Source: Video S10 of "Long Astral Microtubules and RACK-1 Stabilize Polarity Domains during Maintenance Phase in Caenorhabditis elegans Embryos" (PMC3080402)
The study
The authors deplete proteins by feeding RNAi and film live one-cell C. elegans embryos, to ask whether microtubules, particularly astral microtubules, have a role in the maintenance phase of anterior-posterior polarity, after the PAR domains have been established.

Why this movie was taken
It is one of a series of RNAi treatments compared with control embryos in the same triple-labelled strain. Here the tubulin subunit TBB-2 is depleted by partial feeding RNAi, with the duration chosen so that the worms still produce embryos. Red is mCherry-PAR-6, a marker of the anterior cortex. Green is both GFP-PAR-2, a marker of the posterior cortex, and GFP-TBB-2 (tubulin), so these two share one colour. It is a single mid-focal plane by spinning disk confocal, with anterior to the left and posterior to the right. Frames are stated to be 20 s apart; no clock or scale bar is visible in the frames supplied.

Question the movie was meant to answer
When tubulin is depleted, where are the PAR-6 and PAR-2 domains and the boundaries between them over time, and how do the microtubules look?

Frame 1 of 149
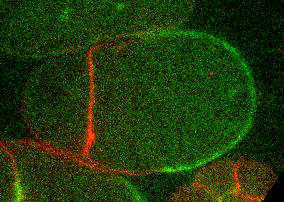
The central C. elegans embryo is an already polarized zygote with a deep furrow near its anterior end. mCherry-PAR-6 marks its anterior cortex and GFP-PAR-2 forms a broad posterior cap, with only a narrow, dim transition where they meet on each side. In wild-type zygotes, actomyosin flow and a centrosome-associated cue establish these domains. Mutual exclusion then holds them: PKC-3, acting with PAR-6, phosphorylates PAR-2 off the anterior cortex, while PAR-2 recruits PAR-1 to keep anterior PARs out of the posterior. By depleting the tubulin TBB-2, the experiment asks whether holding the boundary also needs microtubules, particularly the astral ones reaching the cortex.

A PAR-6-rich membrane crosses the cell and closes off a smaller anterior compartment within the same egg outline. A round, GFP-poor area the size of a pronucleus lies against the posterior cortex, probably the paternal pronucleus, which in a control zygote sits there while the pseudocleavage furrow is in. The partition is therefore probably an unusually deep pseudocleavage furrow, although an anterior cell or an oversized polar body cannot be excluded from one plane.

No spindle or long aster is evident. Faint patches beside the probable pronucleus are possibly small centrosomal arrays, as expected after tubulin depletion. Cortical signal in the shared channel is most likely PAR-2, given its continuous posterior cap.

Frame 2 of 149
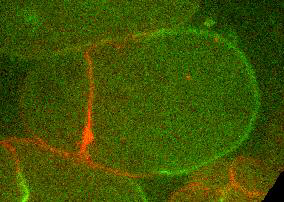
The two PAR domains are holding their ground: over a nominal 20 s, PAR-2 still covers the posterior cortex and PAR-6 the anterior, with both boundaries in nearly the same places. Mutual exclusion is therefore still keeping the domains apart, but this interval is too short to show whether depleting tubulin weakens maintenance. The PAR-2 cap looks fainter against a cytoplasm that is brighter in both channels, which is more likely a change in imaging or display than PAR-2 leaving the cortex.

The membrane closing off the anterior end has become slightly bowed, and PAR-6 is more concentrated in a thickening near one end of it. This could be a membrane fold, a small trapped body such as a polar body, or local cortical gathering; one focal plane cannot separate these.

Microtubules remain unresolved. The faint posterior patches I suggested might be centrosomal arrays are no longer distinguishable, so that reading is weaker.

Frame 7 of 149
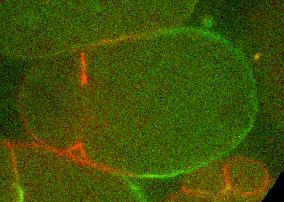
The partition near the anterior end is failing: over about 100 s a PAR-6-rich membrane that crossed the whole cell has opened, so the two compartments now appear to share cytoplasm in this plane. First its base splayed into a small triangle, as if two apposed membranes were parting. The PAR-6-rich thickening then dispersed and the middle faded. In the last 20 s a gap appeared, leaving a tongue on one side and a stub on the other. This looks like a deep pseudocleavage furrow relaxing, which makes an anterior cell or polar body less likely. A probable paternal pronucleus still sits against the posterior cortex and a dim, round area in the anterior compartment is probably the maternal one, so the zygote has not yet divided its nuclei; failed cytokinesis is the weaker alternative. Actomyosin probably drew the furrow in, and lack of microtubules may have let it go unusually deep.

PAR-6 and PAR-2 stay mutually exclusive through this rearrangement. PAR-2 has edged anteriorly along the side bearing the stub, while the opposite boundary holds roughly steady, perhaps because relaxing cortex carries the domains. No asters or spindle are visible.

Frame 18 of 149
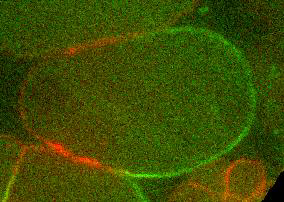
The furrow has completely regressed, leaving one undivided cell in this plane. Its remaining tongue and stub collapsed onto the cortex within about 40 s, and no ingression returned over the following three minutes. That speed suggests stored cortical tension pulling slack membrane flat. The two dim, round areas stay put, one in the anterior cytoplasm and one against the posterior cortex, as expected of two pronuclei that have not met. In wild-type zygotes a growing sperm aster draws them together; here there may be too few microtubules. Two unmet pronuclei also support pseudocleavage relaxation over failed cytokinesis.

PAR-6 remains enriched where the furrow was rooted: a small spot on one side, and on the other a thick patch that lengthens along the cortex into two strong segments. This is probably folded or excess membrane being gradually spread out, so the brightness need not mean new PAR-6 recruitment.

The PAR domains ride through this largely unchanged. PAR-2 keeps its continuous posterior cap, and both boundaries stay within small fluctuations after the anterior creep on the stub side ends. Mutual exclusion is therefore holding without any resolvable asters or spindle, although residual microtubules could be below detection. PAR-6 at the anterior pole merely flickers.

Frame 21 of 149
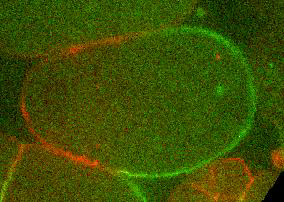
The PAR-6 gathered where the furrow collapsed is evening out along the anterior cortex. Over about 60 s its two thick segments thin and merge into a more continuous band, while the adjoining part of the anterior pole, previously dim, strengthens over the last two frames. This fits the idea of excess membrane being spread flat, perhaps with cortical flow or PAR-6 exchange adding to it, although PAR-6 at the pole has flickered before. The smaller spot on the opposite side persists.

A compact GFP spot is now distinct at the edge of the probable paternal pronucleus, just inside the posterior cortex, where only a faint, diffuse patch was discernible before. It is probably tubulin at a centrosome, coming into focus or gathering microtubules as the cell approaches mitosis; both pronuclei remain intact, so a spindle is unlikely yet. A PAR-2-containing particle is possible, and no astral fibres are resolved.

PAR-2 keeps its posterior cap and both boundaries stay put, so mutual exclusion is holding while PAR-6 redistributes within its own domain.

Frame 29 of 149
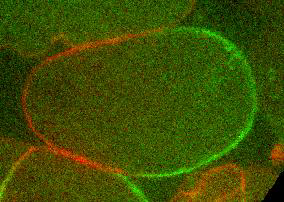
A centrosome is probably gathering microtubules beside the paternal pronucleus before mitosis begins. The GFP spot near the posterior cortex enlarged and brightened over about a minute, stayed compact for roughly another minute, shifted slightly away from the cortex, then gave way within a nominal 20 s to faint patches. A pronucleus-sized tubulin-poor area stayed against it for most of this time, and the anterior one is still present, so this is probably centrosome growth with intact pronuclei rather than a spindle. Drift out of focus explains the sudden loss better than dispersal. No long astral fibres resolve.

As the spot fades, PAR-2-bearing cortex on the nearby posterior flank becomes lumpy, with puncta just inside. Local contraction or membrane folding is plausible, but no furrow has formed.

PAR-6 now forms a smoother anterior band, PAR-2 brightens at the posterior pole, and both boundaries have edged posteriorly. The domains still exclude each other; renewed cortical flow or PAR-2 retraction could explain the small shift.

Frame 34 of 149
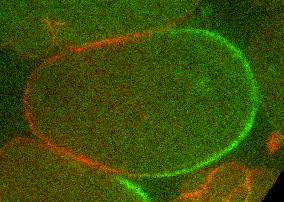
The zygote remains before its first division: the PAR-2-bearing flank that had become lumpy smooths out over about a minute, and no furrow forms in this plane. The lumps were therefore probably transient folding or local contraction. The maternal pronucleus still shows as a dim, round area near the anterior end, so nuclear envelope breakdown has probably not occurred there and no cytokinesis is due.

Faint GFP patches persist inside the posterior half, briefly gathering into a diffuse spot farther from the cortex, dimming, then reappearing as weak patches still farther anterior. They are probably tubulin at the centrosomes, leaving the posterior cortex with the paternal pronucleus while mostly out of the focal plane. The few remaining microtubules, or cytoplasmic flow, could carry them. No astral fibres resolve.

PAR-2 keeps a smooth, continuous cap that goes on brightening at the pole, while the thick PAR-6 band thins. The posterior creep of the boundaries has not continued; they only fluctuate, so mutual exclusion still holds.

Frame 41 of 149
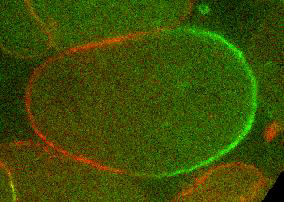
The cell concentrates PAR-2 at its posterior with almost no visible microtubules: over a nominal 140 s the cap stays smooth and brightens at the pole, continuing a rise that began several minutes ago. On the neighbour-facing flank its edge slips posteriorly by roughly a tenth of the cell's length, leaving a dimmer transition zone that PAR-6 does not fill. The opposite boundary hardly moves. Mutual exclusion at the cortex appears to be enough for now; the shift may be PAR-2 concentrating posteriorly or cortex carrying it.

GFP in the posterior cytoplasm stays at faint patches that come and go, with no compact spot or asters re-forming. Tubulin is probably mostly unpolymerized, though small arrays outside this plane would be missed.

The maternal pronucleus is still a dim, round area at the anterior end, so the absence of a furrow fits a zygote that has not yet entered mitosis. The remaining PAR-6 thickening keeps evening out, as expected if slack membrane from the old furrow is still being absorbed.

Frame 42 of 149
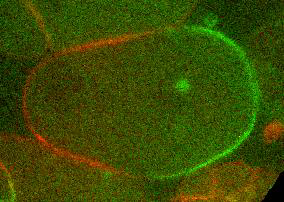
A compact GFP body, probably tubulin gathered at a centrosome, now lies well inside the posterior cytoplasm. It sits where only a faint patch was discernible a nominal 20 s earlier. The neighbouring embryos' outlines and this cell's own contour change in the same step, so the focal plane has probably shifted onto an existing array. Rapid assembly is possible but less likely. No astral fibres radiate from it toward the cortex.

This weakens my suggestion that tubulin was mostly unpolymerized: a small array may have persisted out of plane. The centrosome has evidently left the posterior cortex, where it first appeared. The maternal pronucleus remains dim and round at the anterior end, so the two pronuclei are still far apart; in wild-type zygotes they meet before the spindle forms.

PAR-2 still caps the posterior and PAR-6 the anterior, and the PAR-2 cortex blurs at the posterior pole, as expected from a different optical section. Mutual exclusion is holding without visible astral contact.

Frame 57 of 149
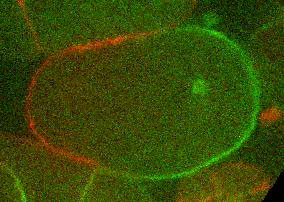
The zygote enters its first mitosis, one pronucleus at a time. In the first minute mCherry-PAR-6 fills a faint, round patch beside the tubulin body, as expected when the paternal pronucleus becomes permeable. About three minutes later the dim maternal area at the anterior end fills in the same way. Separated pronuclei would lie at different distances from centrosomes, which probably explains the delay; loss of the barrier to soluble tubulin is a known sign of nuclear envelope breakdown (PMC10355831).

The compact GFP body persists and drifts slowly toward the posterior cortex, becoming more diffuse late on. A second, much fainter body shows briefly across the paternal patch, so these are probably two centrosomes with stunted arrays. No astral fibres resolve and no furrow forms.

On the flank facing the neighbour whose internal border comes into view, the end of PAR-6 retreats anteriorly and the PAR-2 edge follows by about 15% of the cell's length, across a dim transition zone. Mutual exclusion persists while its balance point moves. PAR-2 may be gaining ground, or the cortex may be carrying both domains; tilt or local contact could contribute. The opposite boundary changes much less.

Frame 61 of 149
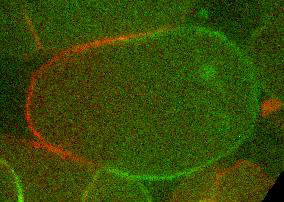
PAR-2 is redistributing within its domain: over a nominal 80 s the posterior pole loses about two-thirds of its PAR-2 above the cytoplasm, while PAR-2 strengthens in the dim transition zone on the flank where the boundary was already moving. By the last frame, a bright PAR-2 edge reaches almost to the end of PAR-6 there, which itself fades slightly. Overall bleaching would not strengthen one flank while dimming the pole. The change comes about five to six minutes after the paternal pronucleus became permeable, when anaphase is plausible; in the control embryo of this series PAR-2 also falls at the pole in anaphase, so part of the loss may be a normal mitotic change. Cortical flow could carry PAR-2 to one flank. A tilted or shifted focal plane may contribute, because the neighbour's curved border appears in the same frames.

On the opposite flank a faint PAR-2 line now runs just inside the PAR-6 line, so either the domains overlap locally or the neighbour's PAR-6-bearing membrane lies against this cell's PAR-2.

The compact tubulin body blurs, disappears, then returns dimmer and closer to the posterior cortex. Moving in and out of focus probably explains this better than disassembly and rapid regrowth. No astral fibres resolve and no furrow forms.

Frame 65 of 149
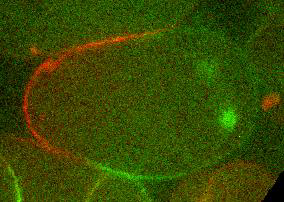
The depleted cell's two compact tubulin bodies are now visible together and moving apart, probably as centrosomes or poles of a stunted anaphase spindle. The first brightens, then dims as a second appears deeper toward the posterior pole; both are visible at a nominal 60 s, and the second then dominates. Their spacing reaches about a quarter of the cell's length, clearly wider than the roughly 30-to-40-pixel-wide pair seen before would span, so this is more than one body drifting. The brightness swap is probably uneven focus. Only a faint haze lies between them and no astral fibres appear.

PAR-2 fades at the posterior pole and along the flank near the first body, continuing the mitotic loss, although a changed optical section may add to it. It stays strong on the flank with the moving boundary, where its edge advances slightly as PAR-6 recedes. The opposite PAR-6 limit holds, while the PAR-2 line inside it fades. PAR-2 is thus lateralizing in this plane, and the bright tubulin body near the pole does not coincide with local PAR-2 enrichment.

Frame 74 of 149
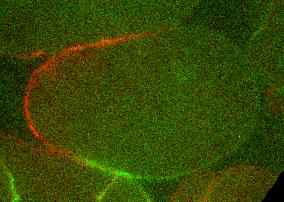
The cell probably leaves its first mitosis without dividing. The two compact tubulin bodies move farther apart, to more than a quarter of the cell's length within about a minute, then both are lost: the one near the posterior pole fades first, while its partner sharpens as it edges anteriorly, peaks after about 120 s, then dwindles to a faint patch within 60 s. Separation followed by dispersal fits centrosomes shedding microtubules at mitotic exit, although staggered passage through focus contributes, since the PAR-6-positive body beyond the posterior pole fades too. No organized spindle, astral fibres or furrow appear.

PAR-2 remains lateralized, and its domain creeps a little farther anteriorly on the neighbour-facing flank as PAR-6 gives way. Its peak now lies near the junction with the neighbour's border, so that membrane may add signal. PAR-2 becomes barely detectable at the pole, yet PAR-6 has not visibly invaded there; exclusion therefore need not be lost, though out-of-focus cortex could hide PAR-2.

The anterior PAR-6 thickening thins late on, with brief PAR-6 material just inside, probably membrane being absorbed or folded.

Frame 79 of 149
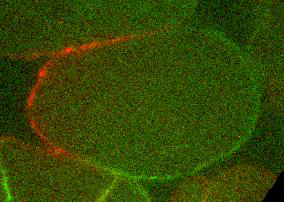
The cell again shows PAR-2 around its whole posterior cortex: over a nominal 100 s the pole regains a faint but continuous cap, while PAR-2 dims at its leading edge on the neighbour-facing flank and leaves a wider transition zone. PAR-6 does not fill that zone, and the opposite boundary hardly moves, so exclusion still holds. PAR-2 may be exchanging or spreading back, but the sharpening posterior outline suggests cortex coming into focus. The lateralization I described was therefore reversible, and probably partly optical.

A compact tubulin body flares near the neighbour-facing flank for a single frame, after only a diffuse patch, then vanishes. A stunted centrosomal array crossing the focal plane is likelier than growth and disassembly within 40 s. No asters resolve, so the returning cap has no visible astral contact.

Anterior PAR-6 becomes patchier and its spots shift as the pole loses some of its smooth curve, probably through local cortical contraction or folding. No furrow forms.

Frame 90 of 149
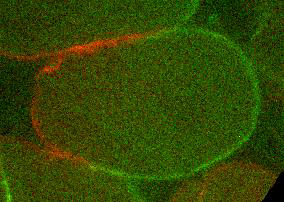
The cell returns to interphase and rebuilds a strong PAR-2 cap with no visible astral contact. Over a nominal 220 s PAR-2 brightens around the whole posterior cortex, including the pole. On the flank opposite the moving boundary its edge advances anteriorly, mostly within the first two minutes, then holds as the tail of PAR-6 recedes. On the other flank, the PAR-2-depleted transition zone narrows as PAR-6 extends slightly posteriorly. PAR-2 recruitment, with renewed mutual exclusion, would explain these sharper boundaries, although a focal shift probably contributes because the adjoining neighbour's borders fade too. The lateralized PAR-2 I described was therefore not a lasting loss of polarity.

A compact tubulin body shows for one frame near the neighbour-facing flank about a minute in, then fades; it is probably a centrosome crossing the focal plane. Toward the end a pronucleus-sized tubulin-poor area emerges in the posterior half, probably a re-formed nucleus.

The anterior cortex buckles: a PAR-6 spot swells, opens into a small loop, thickens again, then becomes a hooked infold. PAR-6 meanwhile weakens at the pole but thickens along the adjacent flank, probably through local contraction and membrane folding. An enclosed polar body is possible. No division furrow forms.

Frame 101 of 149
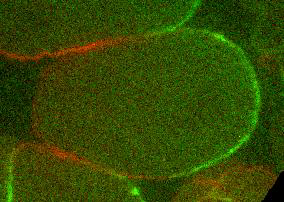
The PAR balance shifts toward PAR-6 on the neighbour-facing flank, where PAR-2 had advanced during mitosis. Over a nominal 220 s the PAR-2 edge retreats posteriorly there by more than a quarter of the cell's length, and in the last few frames a thin PAR-6 line occupies the vacated cortex. Much of that line borders a gap between embryos, so a neighbour's PAR-6 is unlikely to explain it. PKC-3 entering with PAR-6 probably displaces PAR-2, though local flow or tilt could contribute. The mitotic advance on this flank was therefore not stable.

PAR-2 strengthens around the posterior pole; the opposite boundary hardly moves, although the neighbour's PAR-2 obscures its edge. The cap is thus shrinking on one side and concentrating while exclusion holds. The tubulin-poor nucleus becomes clearer and settles near the posterior cortex, so this rearrangement happens in interphase. No tubulin body or aster resolves in this cell; the bright GFP spot that appears late lies outside it, at a neighbour's border.

The hooked anterior fold flattens within about 80 s, favouring transient buckling over a polar body. PAR-6 then blurs and fades at the anterior pole, through dispersal or defocus.

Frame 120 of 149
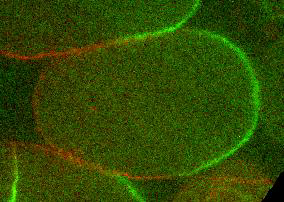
The cell settles into a smaller, smoother PAR-2 cap, with mutual exclusion still strong. Over a nominal 380 s PAR-2 evens out around the posterior and becomes strongest at the pole. On the flank where it had retreated, its edge slips back only slightly more, and PAR-6 persists as a sharper line right up to it. PAR-6 has therefore held that cortex, and the fast retreat has slowed to near balance.

On the opposite flank, PAR-2 signal extends anteriorly along the shared border as PAR-6 weakens. Because that signal is continuous with the neighbour's cap, it may not be this cell's domain advancing.

The interphase nucleus stays near the posterior cortex as a tubulin-poor area. About three minutes in, two small GFP spots appear together between it and the cortex, then fade within a minute; they are probably duplicated centrosomes with very little tubulin. Bright PAR-2 puncta also come and go on the cortex itself. No asters resolve.

PAR-6 at the anterior pole returns as a thin, rounded line, so its earlier fading was not lasting. No furrow forms.

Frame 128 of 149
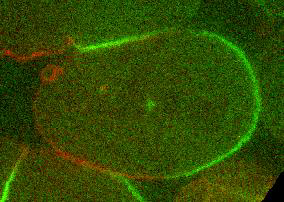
The undivided cell now shows two nuclei, as expected after a mitosis without cytokinesis. One tubulin-poor area remains near the posterior cortex and a second appears near the cell centre. A GFP body shows briefly at the edge of the posterior nucleus early on, and in the last frame a compact one sits at the edge of the central nucleus, far from the cortex. It is barely visible a nominal 20 s earlier, so a stunted centrosomal array entering focus or gathering tubulin are both possible. A fainter spot across that nucleus carries both channels and need not be tubulin alone. No asters or furrow appear.

On the flank where PAR-2 had retreated, its edge regains a little ground in the last few frames and PAR-6 shortens, so that boundary remains adjustable.

On the opposite border, PAR-2 signal slides steadily anteriorly as PAR-6 recedes, and it now ends abruptly at a PAR-6-bearing notch, separated from this cell's cap by a dim stretch. This probably belongs largely to the neighbour, perhaps starting to furrow.

At the anterior end, a PAR-6 spot becomes a hollow ring, either a closed membrane fold or a polar body coming into focus; I ruled too strongly toward buckling before.

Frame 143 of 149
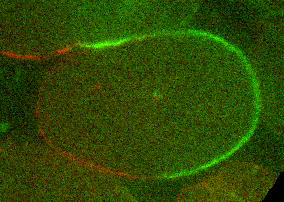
The cell enters a second mitosis with two nuclei in one cytoplasm. Two GFP bodies flank the central nucleus, one on its anterior and one on its posterior side, and a first sign of breakdown comes in the posterior nucleus: about 80 s in, mCherry-PAR-6 fills it, then fills the central one within about a minute. The spacing of the two bodies across that nucleus makes them probably its two centrosomes. Both persist through most of this interval at changing brightness, the anterior one peaking over about a minute, and both stay small, with no visible asters and no approach to the PAR-2 cortex.

PAR-2 regains cortex on both flanks over a nominal 300 s. On the free flank its edge advances anteriorly by nearly a tenth of the cell's length before slipping back slightly at the end, with PAR-6 shortening ahead of it. On the border shared with the furrow-suspect neighbour, it extends into the dim stretch until faint signal nearly joins the brighter segment beyond, though the neighbour's membrane may contribute. Exclusion still holds.

The anterior PAR-6 ring collapses and vanishes within about 200 s, through fold flattening or a polar body leaving focus. The PAR-6 notch also flattens, weakening my suggestion that the neighbour was starting to furrow.

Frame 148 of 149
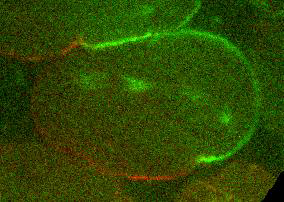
The undivided cell has progressed through its second mitosis to four tubulin sites: over a nominal 100 s two bright bodies form in the anterior half, a third appears near the posterior cortex, and a faint fourth lies between. This is about four minutes after both nuclei became permeable. Two nuclei with two centrosomes each would give exactly four, so one mitosis without cytokinesis and one further round of duplication explain the number. The bodies are broader than the dots before, probably as tubulin gathers into stunted poles or spindle pieces; a focal shift may contribute. Each stays short, with no fibres resolved to the cortex.

PAR-2 dims at the posterior pole, as it did late in the first mitosis. On the free flank its edge withdraws posteriorly, slowly at first and then abruptly in the last 20 s, and PAR-6 advances behind it, so exclusion holds. The PAR-2 edge brightens as the cortex there bends inward, suggesting renewed actomyosin contraction bunching the membrane, perhaps an early ingression.

On the opposite border, PAR-2 fills the former dim stretch, but the neighbour's returning outline suggests two apposed membranes contribute.

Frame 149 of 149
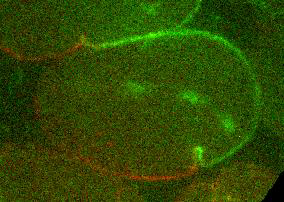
The cell is folding its cortex inward at the PAR boundary on the free flank. Within a nominal 20 s, the bright PAR-2 edge that was bending inward has become a short ingression pointing into the cytoplasm. PAR-2 lines it, faint PAR-6 lies along its anterior side, and the PAR-6 tail reaches its base, so exclusion persists even where the membrane folds. Actomyosin contraction at the boundary probably drives it, which supports the early ingression I suggested. Its timing, late in the second mitosis, suits an attempt at cytokinesis, but no matching fold appears opposite, so transient buckling remains possible, and the movie ends before showing which.

The fourth tubulin body brightens between the fading central one and the persistent posterior one, while the anterior one is gone. The two posterior bodies now look like a pair, as expected of the poles belonging to the posterior nucleus, with the other pair leaving focus or dispersing. No astral fibres resolve to the ingression or cap, and the cell ends polarized with a movable boundary. Residual microtubules below detection cannot be excluded.

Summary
In one-cell embryos, anterior PAR-6/PKC-3 and posterior PAR-2/PAR-1 exclude each other from the cortex; the movie tests whether holding that division needs microtubules. The TBB-2-depleted zygote stays polarized for its nominal 49 minutes while tubulin forms only short, compact bodies. A deep PAR-6-rich furrow, probably pseudocleavage, opens by 2 min and is gone by about 6 min. Two probable pronuclei never meet: the paternal one becomes permeable at about 14 min and the maternal one about three minutes later. PAR-2 then leaves the posterior pole and gathers on one flank as two tubulin bodies separate and disperse (19–24 min), without cytokinesis. The cap returns by 30 min as a nucleus re-forms, and by 33 min PAR-2 has withdrawn from that flank while PAR-6 occupies it. Two nuclei enter a second mitosis at about 44 min; by 49 min four tubulin sites have appeared, PAR-2 dims at the pole again, and the cortex folds inward at the free-flank boundary.

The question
Partly answered. PAR-6 stays anterior and PAR-2 posterior, with little resolved overlap, so polarity persists without visible astral contact. The boundaries begin near mid-cell (frames 1, 29), and on one flank PAR-2 slips back by about a tenth of the cell's length before mitosis (frame 41). On that flank it then reaches far anteriorly during mitosis (frames 61, 74), retreats past mid-cell by frame 101 and ends near the posterior in frame 149; opposite, its signal finishes far anterior. Boundary position is therefore unstable, although tilt, focus and neighbouring membranes contribute. Control PAR-2 also dims at the posterior pole in anaphase but keeps its flanks, so the sideways shift is the more abnormal part. Microtubules appear as faint patches or compact bodies (frames 61, 149), with no resolved long astral fibres. Partial depletion and a single embryo prevent attributing the boundary movement firmly to microtubule loss.

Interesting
1. An anterior furrow fully crosses the cell in this plane, then regresses while both probable pronuclei are intact (frames 1–18). Too few microtubules may let pseudocleavage go abnormally deep; the zyg-9 embryo of this series also makes deep PAR-6-rich folds at this stage. Moderate to high confidence for pseudocleavage, low for the cause. Film with histone and myosin markers from symmetry breaking.

2. The PAR-2 cap tilts during mitosis, losing the pole while extending along one flank, then recovers in interphase (frames 61, 74, 101); polar dimming recurs late in the second mitosis (frame 148). Mitotic changes in cortical flow or PAR exchange, normally steadied by a centred spindle, could drive it. Moderate confidence for the timing, low for the cause. Take z-stacks of isolated embryos, track cortical myosin, and photobleach PAR-2.

3. Two nuclei become permeable about a minute apart in one cytoplasm, followed by four tubulin sites and a one-sided fold at the PAR boundary (frames 132–149). The nuclear and centrosome cycle probably continues without division, and the boundary may help position contractility. Moderate to high confidence for the second mitosis, low for the link to the fold. Label centrosomes (SPD-5), DNA and myosin separately, film longer, and test whether the fold survives when PAR polarity is removed.

